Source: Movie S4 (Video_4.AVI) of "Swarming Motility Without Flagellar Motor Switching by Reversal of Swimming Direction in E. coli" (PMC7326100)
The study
The authors grow E. coli lacking cheY, whose flagellar motors turn only counterclockwise and do not switch direction, on soft Eiken agar swarm plates containing the surfactant Tween 20. They track single cells and image the flagellar filaments of cells in crowded surroundings.

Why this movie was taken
To see the flagellar filaments of a cheY mutant swarmer cell directly while it moves. The filaments carry a cysteine-modified flagellin (FliC S353C) stained with Alexa Fluor 568 maleimide, shown in greyscale. Labelled cells from the swarm monolayer were put back into a swarm, then lifted off and imaged between a glass coverslip and a thin PDMS sheet; unlabelled neighbours may be present but not visible. Single panel, 100x oil objective, 10 ms exposure, recorded at 80 fps (12.5 ms per frame), played at 25 fps. The printed clock runs from -0.8875 s to 1.1125 s, with zero chosen by the authors. Scale bar 5 µm.

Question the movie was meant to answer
How do the cell body and its flagellar filaments move and change in arrangement over time when the motors cannot switch direction?

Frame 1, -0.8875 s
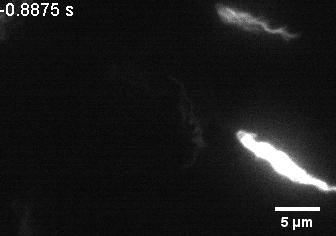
Each swarmer cell here is a rod driven by several flagella, each a rotary motor in the envelope turning a long helical filament through a flexible hook. In wild-type E. coli, phosphorylated CheY binds the motor's switch complex and promotes clockwise rotation, which pulls filaments out of the bundle and can change their helical form. Without CheY the motors turn only counterclockwise, so the normal left-handed filaments should wrap into one bundle that pushes the body from behind. In wild-type swarms, cells can also back up without turning the body around, by moving the bundle to the other pole. The experiment asks whether the bundle can loosen, move or re-form when no motor can reverse, leaving crowding, surfaces and mechanical load as possible causes.

At this moment two labelled cells look bundled: in each, Alexa-stained filaments run along the body and gather into a narrow tail beyond one pole, wavy in the dimmer cell. The brighter cell also has stain looping around its blunt pole, probably filaments not fully drawn into the bundle, though saturation hides its body and individual filaments. Faint wavy strands nearby are probably filaments of a weakly stained or out-of-focus cell, or shed ones. The tails suggest blunt-pole-first swimming, but one frame cannot show direction.

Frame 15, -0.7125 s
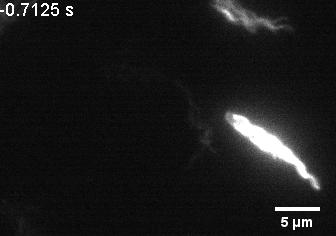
Both labelled cells swim blunt pole first, confirming the direction their tails suggested: the left-handed filaments, turning counterclockwise, push from behind. The brighter cell advances about 2 µm along its axis in 0.175 s, roughly 12 µm/s and faster in the second half. Its front swings slightly as it goes, probably because the body counter-rotates and wobbles against the bundle's torque.

The bundle is not rigid. A filament briefly sticks out from the brighter cell's flank and is no longer separate 25 ms later; the tail then forks and closes again by now. The dimmer cell's tail still looks split into wavy strands. No motor need reverse for this: uneven drag, contact with the surfaces or unequal filament speeds could separate strands, and continued counterclockwise rotation would draw them back together.

The dim, rounded cap now ahead of the brighter stain may be the body's own pole, so the earlier reading of looping filaments there is uncertain. Neither bundle has changed poles.

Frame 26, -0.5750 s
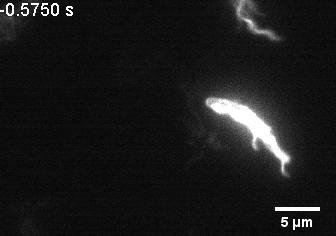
The brighter cell keeps swimming blunt pole first while its bundle loosens. The tail splits by -0.6625 s, and by -0.6375 s several strands fan out and a filament loops from the flank. By now that filament, or another, stands out sideways as a short spur, and only one thin, kinked strand extends past the compact rear.

The front pole travels about 3 µm in all and veers after the splaying begins, leaving the body and its filament coat arched. Strands pulling off-axis could steer the cell. It also comes within roughly 2 µm, in projection, of the faint wavy filaments noted at the start, which spread and lose their alignment as it arrives. Contact or shared flow with that weakly stained neighbour, or with a wall, could therefore both turn the cell and comb its filaments apart. Either route fits motors that only turn counterclockwise, and this separation lasts longer than the earlier fork.

The dimmer cell does the opposite: its split tail gathers into one wavy strand as it swings, so bundles can tighten again without switching.

The outlined dim cap at the leading end strengthens the reading that it is the body's pole. Neither bundle has changed poles.

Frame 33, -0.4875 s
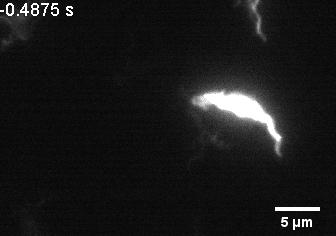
The brighter cell re-forms its bundle while still swimming blunt pole first, so counterclockwise rotation alone seems enough to recover from a loosened state. The flank filament persists until about -0.5375 s, shrinks to a stub by -0.5125 s and is gone by -0.5000 s, while the frayed rear gathers into one tapered, slightly wavy tail. Neighbouring filaments turning the same way probably wound it back in, although it could be hidden against the saturated body.

Propulsion does not falter: the front pole advances about 1.5 µm in 0.0875 s, near 17 µm/s. The body keeps its arch and continues to turn as the bundle closes, so splayed strands alone do not explain the veer; a surface, or the faintly stained neighbour now beside its flank, may contribute.

Another filament sticks out near the leading pole at -0.5375 and -0.5000 s but is barely visible between and now. Its flickering suggests filament rotation or body roll, not lasting unbundling. The dimmer cell's tail stays gathered as it swings. Neither bundle changes poles.

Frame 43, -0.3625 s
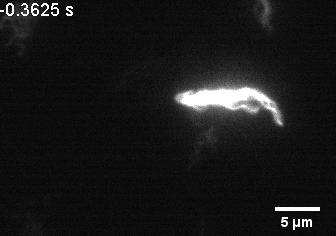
The brighter cell's bundle starts to open again, although it still drives the cell blunt pole first. The tail stays gathered through -0.3875 s, apart from a short spur near the rear at -0.4250 s that is gone by -0.4000 s. Strands then become visible along one flank, and by now a filament bows away from the rear of the coat, leaving a gap before it nears the tail again. With every motor turning counterclockwise, this could be slack between filaments anchored at different sites, unequal speeds or drag, rather than a reversal.

Thrust persists: the front pole advances about 2 µm in 0.125 s, near 16 µm/s, and faster in the second half. The arched body and coat straighten while the tail stays bent behind them, so the arch was not fixed in this view; relaxing load or roll of a curved cell could explain that.

The dimmer cell's tail divides again into two strands as it leaves the field, so its gathering was temporary. Neither bundle visibly changes poles.

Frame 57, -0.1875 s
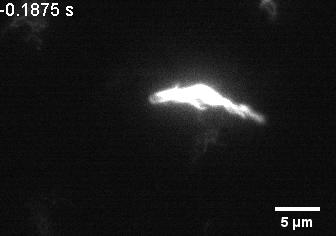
The brighter cell's bundle splits fully, then closes again, while the cell keeps swimming blunt pole first. The bowed filament noted earlier was the start: by -0.3375 s the tail is coming apart, and by -0.3000 s a thick, straight arm and a thin, wavy strand diverge widely behind the body, with a small loop between them. The thick arm is probably several filaments still bundled, though saturation cannot exclude the rear pole of the body.

The two branches converge by -0.2500 s and form nearly one tail by -0.2125 s, so this is the widest opening so far, reversed in about 0.1 s. In simulations, helices turning the same way with unequal torques slip out of a bundle and rejoin it [PMC3747275], so no motor need reverse here. As the tail closes, a strand lifts off beside the leading pole for about 0.05 s, so loosening is not confined to the rear.

The front pole advances about 3 µm, averaging 16 µm/s, but not evenly: it drops from nearly 20 to about 11 µm/s between -0.3000 and -0.2500 s, while the fork is open, then recovers. Split strands may push less well, though similar dips occurred while the tail was gathered. The arch returns as the fork closes, and a new spur leaves mid-flank, so loosening may be recurrent. The bundle stays at the rear.

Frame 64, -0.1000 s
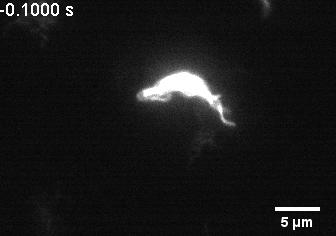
The brighter cell bends sharply as its bundle loosens again, this time at both ends. Its front pole still leads, covering about 1.4 µm, but slows from roughly 20 to 10 µm/s after -0.1375 s. The tail tip moves faster than the front, so the ends draw closer while the arch deepens. Rear thrust against a front held back by a surface or unseen neighbour could bend the cell and coat this way. Roll of a curved cell could contribute, and saturation hides how much of the arch is body.

Filaments also rearrange. The mid-flank spur shrinks from -0.1375 s and is lost from view, while from -0.1250 s a strand separates beside the leading pole and now runs back along the inner side of the arch. Unlike the earlier flicker there, it persists over several frames. The tail thins to one kinked strand with a blurred companion and a rear spur. Uneven load on counterclockwise filaments could do this. Most thrust still seems to come from the rear, with no pole change.

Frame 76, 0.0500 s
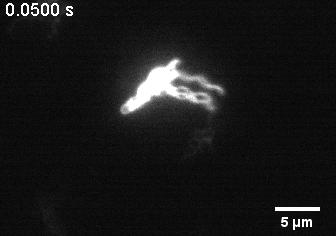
The brighter cell's bundle opens into separate branches that no longer lie along its body. A gap appears inside the coat by -0.0750 s, one strand bows outward, and its end separates from the other branch around 0 s. By now one wavy strand and a looped pair, probably intertwined filaments, trail at a wide angle to the straight, thick segment. The waves repeat roughly every 2 µm, nearer the 2.5–3 µm pitch of normal filaments than the 1.3 µm of curly ones [PMC7522084], so they give no sign of a change in helical form.

That segment is probably the body with filaments along it, turning as its rear swings away from the branches. If so, much of the earlier "bent cell" was a straight body plus an angled bundle. The short projection at its rear could be the other pole or a filament.

The front pole moves about 2.4 µm, partly by swinging, while the branch tips nearly stall along the original swimming direction after 0 s. They now lie beside the weakly stained neighbour, one of whose faint strands reaches toward them, so contact or shared flow could add drag. Off-axis thrust, or drag on the branches, could turn the body without motor reversal. The filaments have not moved to the leading pole.

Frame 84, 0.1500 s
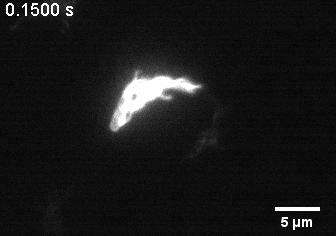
The brighter cell rebuilds its rear bundle while it keeps turning. The looped pair separates into two strands by 0.0625 s, supporting the intertwined-filament reading. The wavy branches stay apart through 0.1125 s, then mostly merge within 25 ms, leaving one thick tapered tail and a short stub on the inner side by now. Filaments that all turn counterclockwise can roll around one another into a bundle this quickly once they touch, so no reversal is needed.

The branch tips move forward again, about 2.5 µm, so their stall was brief. The front pole covers a similar distance while the body swings further, which suggests the angled bundle still pushes off-axis.

Loosening shifts onto the body: gaps open in the coat from 0.1000 s, a filament loops off the outer flank at 0.1375 s, and a spur stands there now. Filaments near the front may be slack or crossing over the body, but the tail still trails. The rear projection thins, frays and is lost by 0.1375 s, favouring filaments over a cell pole.

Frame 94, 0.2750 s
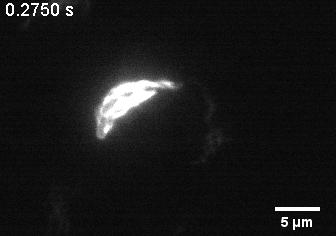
The brighter cell settles into an open arrangement: part of its bundle still trails and pushes, while other filaments lie spread over the body. The outer-flank spur shrinks after 0.1750 s and is gone by 0.2500 s, and the inner stub merges into a tapered end by 0.2375 s. The thick tail narrows to one slender, wavy strand fed by an arched outer band. A straighter inner segment ends short of it.

The body shows more of itself as filaments leave it: the dim, outlined cap at the leading pole lengthens backward along the outer band, at a steep angle to the inner segment. The inner segment is therefore probably filaments, and the body is still turning away from the trailing tail. Gaps between band and segment persist and lengthen, with oblique strands crossing at roughly 2 µm intervals. That fits helical filaments of normal pitch passing over the body, but whether they wrap around it cannot be told from this projection. Slack or uneven drag on filaments that all turn counterclockwise could hold them there.

The front pole advances about 1.7 µm, near 13 µm/s. After 0.1750 s it moves roughly along the tail's line, partly sideways to its own tip, so rear thrust probably still dominates. The tail has not changed poles.

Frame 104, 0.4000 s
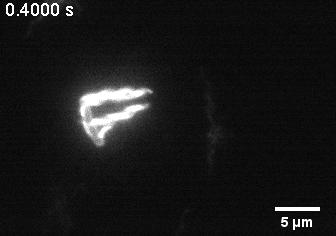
The brighter cell's filaments sort into separate bundles while its body turns broadside to them. The small gaps in the coat merge from about 0.3375 s into one opening. Strands in the lower branch visibly cross until 0.3750 s, then draw into one wavy bundle by now. That fits counterclockwise filaments winding around nearby partners, with groups anchored too far apart to join. An upper bundle, a mid-body bundle and a short strand near the old leading pole now all trail the same way. A fainter filament flickers in and out on the opposite flank, ahead of the body, so not all have joined a trailing group.

As filaments leave it, the outlined cap at the old leading pole proves to be the end of a dim segment about 5 µm long across their front, probably the whole body. Its axis has swung steadily, by at least about 60° since the branches opened at 0.0500 s, so the body was already turning inside the thick segment seen then.

The old leading pole moves less than 1 µm and nearly stalls, while the opposite end of that segment swings forward and now leads. Uneven thrust from separate bundles, perhaps pivoting on a surface or neighbour, could turn the body this way. That could begin a pole exchange without motor reversal, though it is not complete.

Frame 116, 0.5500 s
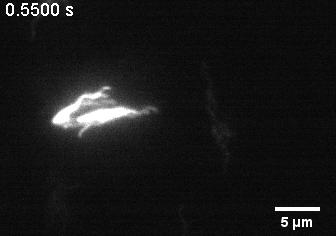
The brighter cell all but completes the pole exchange: the end that had begun to lead stays in front, and the old leading pole swings in behind it. The dim segment keeps its length of about 5 µm while turning from nearly broadside into rough alignment with the lower bundle by 0.5250 s, supporting its identity as the rigid body. The new front advances nearly 4 µm, partly by swinging, so thrust recovers as the body aligns.

The lower bundle now trails past the old leading pole, and the short strand there merges into it by about 0.4875 s. A different filament, which had been sticking out ahead of the body's flank, is swept under the turning body and now trails from that side as a small spur. The upper bundle, apparently rooted near the new front, is carried forward. Around 0.4750 s its strands open into eyelets about 2 µm apart, as intertwined helices of normal pitch would, and a fainter strand separates.

The bundles kept trailing in nearly the same direction while the body turned beneath them, so flexible hooks and uneven thrust could exchange the poles without motor reversal. The cell still lacks one common bundle, and saturation now hides the body.

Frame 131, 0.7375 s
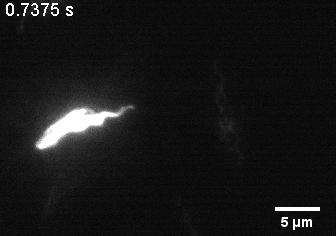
The brighter cell gathers its separate bundles into one behind the new front, apparently finishing the pole exchange. The front advances about 3.3 µm, near 18 µm/s. Its first movement is mostly a sideways swing, but from about 0.6375 s it runs along the cell's axis, as expected once thrust and body line up.

Joining is not a single step. The side spur is lost and the gap between bundles narrows by 0.6125 s, yet the tail forks into two wavy strands at 0.6375 s. Gaps and loops near the front close by 0.7125 s, while strands arching over the flank shrink to fine loops. Within another 25 ms these almost disappear into a compact coat with one wavy tail.

Filaments all turning counterclockwise could wind together this way as flow sweeps them back along the aligned body, without motor reversal. Saturation hides the body, so some filaments may lie over it rather than be truly bundled.

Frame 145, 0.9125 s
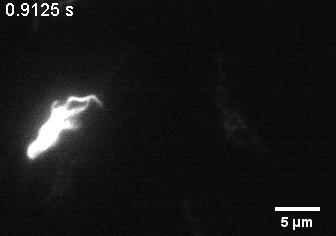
The brighter cell keeps its new front, but its gathered bundle comes apart again within 0.2 s, so the pole exchange does not leave a stable single bundle. The front slows before the tail opens: it advances only about 1.3 µm, near 8 µm/s and slowest between about 0.7750 and 0.8500 s, while the tail tip closes in by roughly 2 µm and the cell and its filaments arch. The same order came before the earlier reorientation, which suggests the front meets resistance while the rear still pushes. A surface or unlabelled neighbour could supply it; another faint, blurred set of filaments is visible, but beside the front rather than ahead of it. Reduced or off-axis thrust could also contribute.

Loosening begins along the body. A filament loops off the flank near the front at 0.7625 s and is gone by 0.8000 s, when an inner strand separates. The tail kinks and forks by 0.8500 s, and by now a long wavy strand, a middle strand and an inner stub diverge. Mismatched loads on counterclockwise filaments could separate them without reversal. The dim cap showing at the front around 0.8000–0.8500 s supports its being a body pole.

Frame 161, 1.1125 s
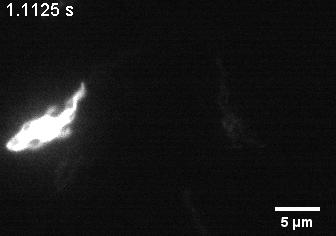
The brighter cell closes its forked rear bundle while keeping the new front, so the exchanged polarity survives another loosening. The long and middle strands diverge most around 0.9500 s. The middle strand then shortens to a spur, and by 1.0750 s one thick, kinked tail remains, as expected if filaments all turning counterclockwise wind back together.

The front advances about 2.6 µm, near 13 µm/s, so propulsion recovers from the earlier slowdown, although the last part is partly a swing. The assembly straightens by 1.0125 s and then bends the opposite way. The tail now pushes obliquely on the rear, which could turn the body in the direction seen, though roll of a curved cell or wall contact could contribute.

As the tail closes, loosening moves onto the body: loops appear on one flank at 1.0750 s and on both by now, with gaps in the coat. The movie thus shows recurrent opening and re-bundling, and one apparent pole exchange, in cells without CheY. Uneven load and flexible hooks are plausible causes, but the frames cannot separate them or show motor rotation directly.

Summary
E. coli swims by turning several helical filaments, each driven through a flexible hook. Without CheY, the motors turn only counterclockwise, so normal filaments should bundle behind the body. In the brighter cell the bundle kept pushing, but it repeatedly opened and closed. The cell swam with one pole leading, mostly at 10–20 µm/s but unevenly, while small forks and flank filaments came and went before -0.4875 s. It veered near -0.6000 s as it reached a weakly stained neighbour. The bundle split widely at about -0.3000 s and closed by about -0.2125 s. The cell then slowed, arched and opened its bundle into branches by 0.0500 s, which regathered by 0.1500 s.

Between 0.2750 and 0.4000 s, the filaments sorted into separate bundles as the body, probably the dim 5 µm segment, turned broadside. Its former rear apparently took the lead by 0.5500 s, and one main bundle formed by 0.7375 s. This forked again by 0.9125 s and closed by 1.0750 s, though side loops remained at the end. The dimmer cell's tail also gathered and divided before it left the field.

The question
The movie answers this partly. It shows clearly that a cheY mutant's bundle can loosen, split and re-form within about 0.1 s while the cell swims (-0.3000 to -0.2125 s; 0.0500 to 0.1500 s), and again more slowly (0.9125 to 1.0750 s). It supports, less clearly, a change in which pole leads (0.2750 to 0.7375 s): the body turns steadily while the filaments keep trailing in roughly the same direction. Saturation and overlap hide the body at key moments, so this inference rests on the outlined old pole, visible from about 0.1500 s, and the dim segment at 0.4000–0.5500 s. Motor direction, forces and unlabelled neighbours are not visible, and the weakly stained neighbours show proximity, not contact, so the cause is not shown. The pole exchange shown here is one event in one cell, although the study's own tracking movie of another cheY cell shows the same outcome without the filaments.

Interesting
1. The cell apparently exchanged poles without reversing its travel. In other E. coli, confined cells back up without turning the body, with curly filaments forming the bundle that pushes them the opposite way (PMC7522084); here the body may instead pivot beneath trailing bundles. A tracked cell in the same study's Movie S3 also swings its body through more than 90° and then leads with its former rear. Confidence is moderate. A membrane dye or a marker on one pole, imaged with the filaments across many cells, would test it.

2. The front slowed and the cell arched before two openings (about -0.1375 and 0.8000 s). It also slowed to about 11 µm/s during the split at -0.3000 s, and similar dips came with a gathered tail, so slowing is not a specific sign of unbundling. Unequal torques alone can make a helix leave and rejoin a bundle in simulations (PMC3747275). Resistance at the front may be one trigger. Confidence is low. Imaging neighbours, or steering cells into microfabricated posts, could test whether contact comes first.

3. Separated filaments kept waves of about 2 µm, nearer normal than curly pitch, so unbundling may need no change of helical form. In Movie S5, another cheY cell's filaments bend into broad arcs during a reversal, so this may not hold for every event. Confidence is moderate for the resolved strands and low for those hidden. Unsaturated, faster imaging with fewer labelled filaments could measure pitch and rotation; three-dimensional imaging would show handedness.

